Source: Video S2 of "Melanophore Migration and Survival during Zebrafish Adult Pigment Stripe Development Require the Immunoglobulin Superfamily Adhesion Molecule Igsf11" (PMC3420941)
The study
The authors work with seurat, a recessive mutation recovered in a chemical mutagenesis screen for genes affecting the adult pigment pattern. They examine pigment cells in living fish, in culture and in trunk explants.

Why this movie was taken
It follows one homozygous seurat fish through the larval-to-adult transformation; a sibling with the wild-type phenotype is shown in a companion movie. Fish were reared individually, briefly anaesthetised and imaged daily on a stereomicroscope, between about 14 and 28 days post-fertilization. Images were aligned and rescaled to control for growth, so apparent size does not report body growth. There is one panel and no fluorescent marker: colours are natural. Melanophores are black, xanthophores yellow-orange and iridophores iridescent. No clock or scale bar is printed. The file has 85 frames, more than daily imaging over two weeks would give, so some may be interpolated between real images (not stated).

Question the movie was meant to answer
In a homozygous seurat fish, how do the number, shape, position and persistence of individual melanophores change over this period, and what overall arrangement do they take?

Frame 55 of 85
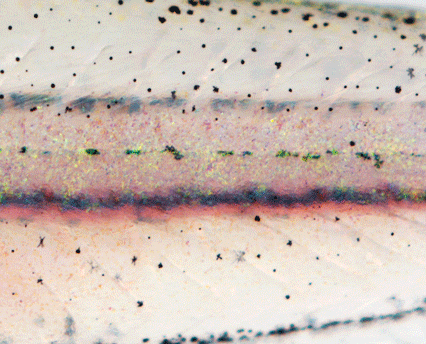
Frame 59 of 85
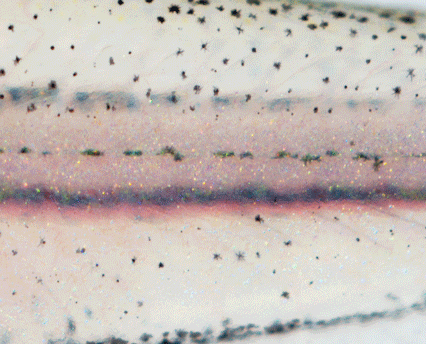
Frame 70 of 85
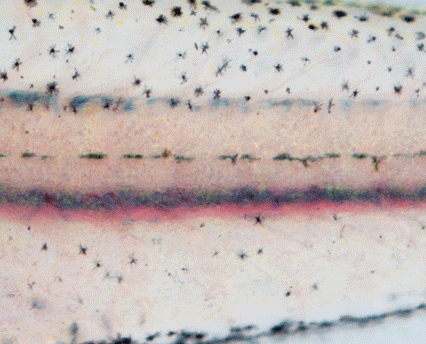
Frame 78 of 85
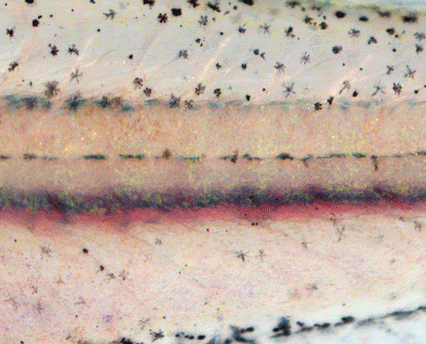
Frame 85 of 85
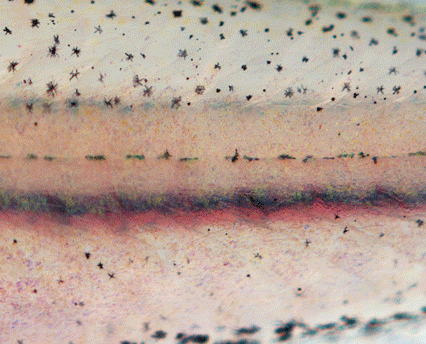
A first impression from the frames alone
A dorsal melanophore appears to break into beads and then a trail of specks. Seen: two long-followed stars are missing by frame 79, a dark clump with small beads stands near one site, and in the last image tiny pigment specks lie around it. Established: dying melanophores in another pattern mutant leave melanin-containing fragments (PMC2776513). Inference: an established, branched dorsal cell, not only a poorly spread one, can be lost late. The break-up falls between daily images, so newly melanizing cells cannot be excluded.

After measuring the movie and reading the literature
Dying black pigment cells, one leaving beads
In the last three images of a seurat fish, 4 of 19 long-followed black pigment cells on the upper flank disappear, one of them leaving a dark clump with beads, but its normal sibling loses a similar share, 4 of 24.

Adult zebrafish melanophores mostly persist once they differentiate, and the authors report that many do not in seurat fish, which lack working Igsf11. The question is whether one dorsal cell can be seen to break up. Nothing here marks dying cells or macrophages, and the control did not separate the genotypes, so death and its cause remain untested.

The movie blends 15 real images; the event falls in images 73, 79 and 85. Of 19 dorsal melanophores followed through at least four images, 15 persist and 4 are lost: two by 79 and two by 85. The first reader's two missing stars are therefore real. One of them, A, is replaced at 79 by a dark clump and beads, and it alone among the 19 has beads close by. The clump lies 9 pixels from A's expected place, farther than neighbours moved, and is gone or much smaller at 85. Fragmentation of A is the best reading, at about 0.65. The other star, C, left no beads at 79.

The trail is weaker. At 85 specks rise over the whole dorsal flank, their clustering is borderline (P = 0.054), and a surviving neighbour has as many nearby as A, five each. Earlier new specks were births as often as passing bodies: of 29, 11 grew into full-sized cells, 11 were gone by the next image and 7 stayed small. I give 0.3 to the specks being mainly A's remains.

The wild-type sibling counts against a mutant-only account. By the same rule and checked by eye, 4 of 24 dorsal cells are missing at 79, without beads. It also has a passing dark clump at 79, and four beads at 67 where two cells had been. In wild type 4 of 24 followed cells have a bead nearby and none of those is lost, so beads alone do not signal loss. One small region of one fish per genotype cannot contradict the authors' larger counts, in which death is plainly commoner in seurat explants (Figure 8C).

The paper already states the process: many seurat melanophores died, judged by melanized debris not illustrated, and Video S2 is captioned as showing frequent loss. The same kind of debris after loss of followed cells is shown in ltk and bonaparte mutants. What is left is one dorsal example. Hourly imaging of several fish of each genotype, with membrane and macrophage labels, would tell debris from new cells.

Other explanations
1) Newly melanizing cells explain most specks at 85 (about 0.55). For: of 29 specks newly seen in earlier mutant images, 11 later exceed 25 px, 7 stay small and 11 are gone by the next image; wild type gives 11, 5 and 13 of 29. So a new speck is as often a growing cell as a transient body. Against: 14 new specks in one image is above the earlier 0-5, and the movie ends before their fate shows.
2) A contracted and moved intact (about 0.2). For: melanin contracts between images, and a 13-px body remains. Against: the offset exceeds the neighbours' p90 and separate beads are present.
3) The clump is an unrelated transient dark body (about 0.15). For: a dark rod stood beside A at 67 and was gone at 73, and wild type shows a dark clump at 79 only.
4) Hidden by focus or depth rather than lost. This cannot be excluded for the bead-free losses in either fish.
5) Interpolation or registration artefact (under 0.05): real images with neighbours matched.

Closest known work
Nearest: PMC3420941 (source, passages read): same mutant, same series, death with melanized debris stated but not shown; nothing new is left beyond one dorsal example and a two-fish count that does not differ.
PMC3667786 (passages read): repeated imaging of ltk mutants shows melanophores lost between days with melanin-containing debris and extrusion bodies, while nearly all persist in wild type; different gene.
PMC2776513 (passages read): bonaparte mutants lose followed melanophores over days, with melanin-containing fragments and extrusion; no loss seen in its wild type; acts through the tissue environment.
PMC3664566 (passages read): larval vps11 mutant melanophores fragment; different stage and cause.

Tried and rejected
Wild-type clusters as plain repeats of break-up: narrowed, because the star at (380,46) survives. Beads as a sign of loss: in wild type 4 of 24 followed cells have one bead nearby at 79 and none of those 4 is a lost cell, so a bead alone does not mark loss. Automatic loss rates: unreliable where stripe cells merge, so losses were checked by eye. Melanin conservation: dark bodies clip. Intermediate frames as time points: blends. A first run of the speck-fate count failed with an index error and was repeated.

